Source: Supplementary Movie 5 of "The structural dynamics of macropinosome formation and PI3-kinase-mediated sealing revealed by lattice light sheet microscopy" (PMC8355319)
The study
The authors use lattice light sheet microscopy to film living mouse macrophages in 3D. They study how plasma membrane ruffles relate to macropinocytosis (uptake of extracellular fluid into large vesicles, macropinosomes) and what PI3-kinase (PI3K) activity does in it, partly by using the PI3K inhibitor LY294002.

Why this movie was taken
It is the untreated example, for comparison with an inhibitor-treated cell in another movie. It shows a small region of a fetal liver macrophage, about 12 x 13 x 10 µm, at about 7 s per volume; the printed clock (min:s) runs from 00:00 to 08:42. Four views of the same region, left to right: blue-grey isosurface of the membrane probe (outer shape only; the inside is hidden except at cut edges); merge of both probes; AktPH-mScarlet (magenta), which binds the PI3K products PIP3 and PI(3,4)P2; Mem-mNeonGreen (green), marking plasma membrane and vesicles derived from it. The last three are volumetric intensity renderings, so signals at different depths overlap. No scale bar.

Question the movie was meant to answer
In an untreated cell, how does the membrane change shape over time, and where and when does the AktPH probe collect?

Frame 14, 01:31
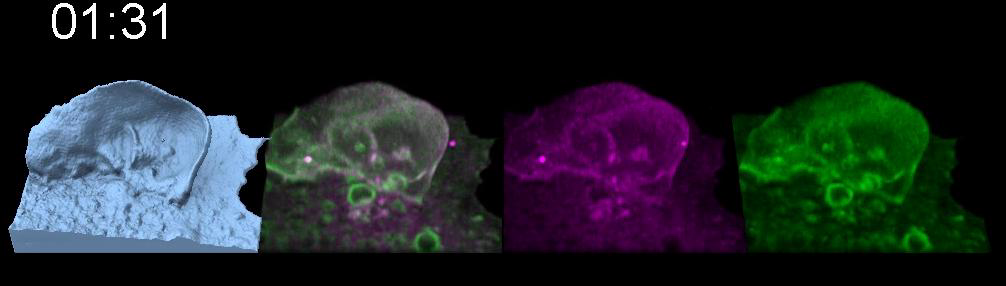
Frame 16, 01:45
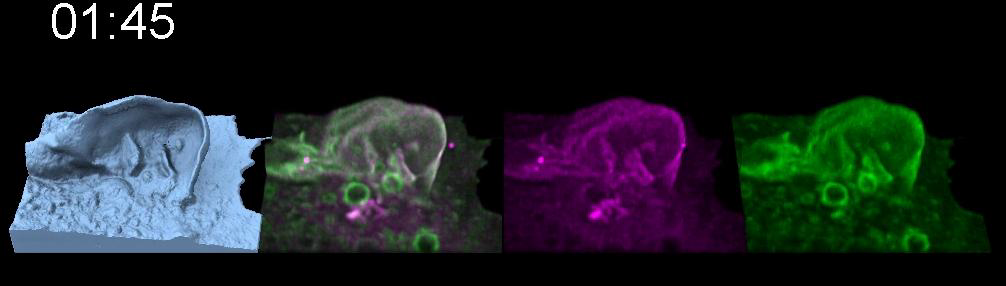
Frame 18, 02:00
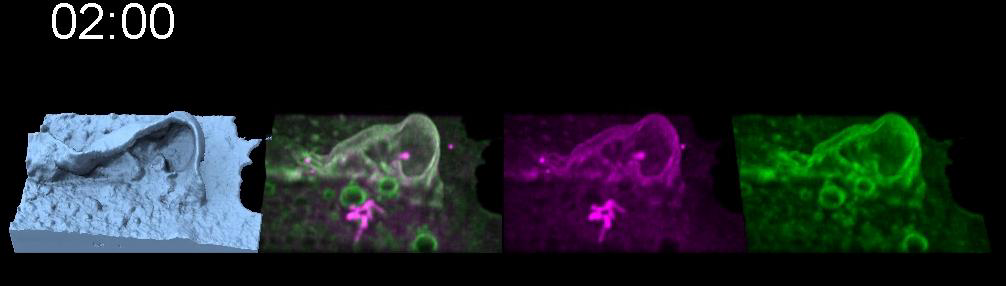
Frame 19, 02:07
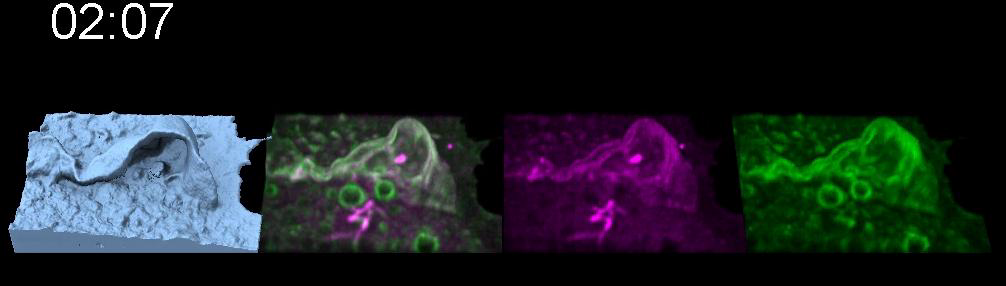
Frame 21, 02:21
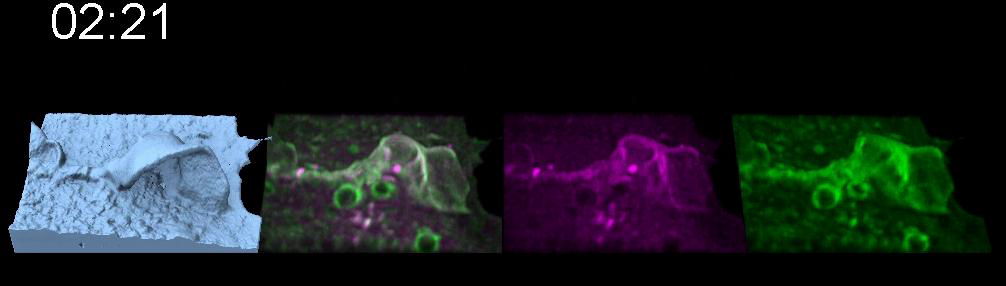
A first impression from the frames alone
Bright branched AktPH structures form under the cup and break up within tens of seconds. Seen: diffuse AktPH patches at 01:31 become a branched structure that reaches about five times the cytosolic level around 02:00, thins at 02:07, fragments by 02:21 and leaves one compact spot. There is little matching Mem-mNeonGreen and no clear surface fold, while the adjacent ring stays AktPH-poor. Inference: PI3K may act on a tubular or narrowly folded membrane, possibly an invagination from the cup base or tubules from a nearby vesicle, too thin to give strong Mem-mNeonGreen. Probe aggregation remains possible, but the branching and rapid remodelling make a static aggregate less likely.

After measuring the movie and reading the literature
Short-lived branched PI3K-probe structure beneath a macropinocytic cup
In 2 of 2 bodies followed, in two untreated macrophage regions, a micrometre-sized body rich in the PI3K-product probe but poor in the membrane marker stretched into a rod or branches and broke into spots within about a minute; what it is made of and where it comes from are untested.

Beneath the base of a curling ruffle in an untreated macrophage, a branched body rich in AktPH, the probe for PIP3 and PI(3,4)P2, brightens, sends out thin arms and breaks into spots. This was seen once in Movie 5; a similar blob-to-rod-to-spots sequence, without branching, was seen once in Movie 3. So 2 of 2 bodies followed stretched and broke up within about a minute. The decisive tests, z-slices, a fluid dye, acute inhibition and a binding-dead probe, could not be run on these rendered movies, so origin and mechanism are untested.

Mean AktPH climbs from 2.9 to 4.5 times the cytosol reference between frames 14 and 18 and falls to 3.0. Against its own site beforehand the rise is about 2.5-fold. The AktPH-high, Mem-low area reaches about 270 pixels, then splits, leaving one spot.

The membrane marker is reduced, not missing: 1.5-1.9 times cytosol, above most shifted masks, though a neighbouring ring contributes and Mem does not rise with AktPH. Nor is the start clean. A bright Mem-poor rod lay beside two small vesicles from frame 6. The lower vesicle, AktPH-rich in frames 1-3, crumples at frame 13 and is gone at 14, where the patch forms, as the upper one widens. That suggests the residue of a collapsed or fused macropinosome, but it was followed by eye, in one event. No such conversion was seen in Movie 3, and later rods at frames 33-40 follow a ruffle collapse. A tubule or slit left at the ruffle base is equally likely.

An aggregate is less likely, because both bodies stretched, broke up and faded. In the LY294002 movie no component of 40 pixels or more appears in 76 frames, but the count also includes vesicle walls, the display differs and only one region was tested, so it does not show that this body needs PI3K. Movie 8 is the same region earlier and adds no independent case.

The paper reports post-closure AktPH and mentions tubulation in one sentence; no passage I found describes these bodies. Fig. 3 starts after this one has gone, and Fig. 4 shows the region earlier. Fig. 2, for Movie 3, was not opened. The nearest paper opened describes Rab10-positive tubules in RAW264 macrophages, which come from Akt-PH-poor cups and form without PI3K activity. What may be new is strong AktPH on such bodies; I class it as a new case of a known kind.

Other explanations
1. Plasma-membrane tubule or narrow slit left at the ruffle base, continuous with the rod of frames 6-13 (about 40%, as likely as the macropinosome origin). For: the rod runs from the ruffle base; a later cluster follows another ruffle's collapse. Against: no surface groove seen, though a thin slit would be missed. 
2. Probe aggregate or autofluorescent body (about 8%). For: low Mem that does not track AktPH. Against: stretching, branching, fragmentation and fading within about a minute in 2 of 2. 
3. Display effect, clipping, chroma compression or movement between colours (about 5%). Against: the separate magenta panel shows the same shape, and clipping is at most 46 px. 
4. Ventral or other deep membrane seen in projection (about 7%). Not excluded without z-slices.

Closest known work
Nearest opened: PMC8203412 (passages), Rab10-positive tubules from premacropinosomes in RAW264 macrophages. Same: tubules near ruffles that come from cups or early vacuoles. Differs: their premacropinosomes carry little Akt-PH and form under PI3K inhibitors. Left as possibly new: strong AktPH on such short-lived, Mem-poor bodies. 
PMC8325962 (opened, passages): JIP4/Phafin2 tubules on macropinosomes; PtdIns3P-marked, RPE-1 cells, no Akt-PH tubule in the passages read. 
PMC8355319 (source, opened): post-closure AktPH and 'tubulation' in one sentence. 
Abstract or opening only, not opened: PMC12444860, repeated Akt-PH pulses on neutrophil phagosomes, a precedent for a second burst; PMC9203271 and PMC9630563, macropinosome shrinkage, budding and fragmentation into tubules.

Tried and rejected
First segmentation box included the cup edge and was unusable; the tighter box still includes some ruffle at frames 10-14 and 23-24. Automatic fit of the lower ring was unstable, and the first upper-ring fit started its search too low and was redone. The Movie 3 census failed because empty background set its median; replaced by a local hue test. Skeleton branch counts depend on the threshold and are not used. Fusion against collapse could not be decided from projected radii. The Movie 6 census is kept only as a weak control.

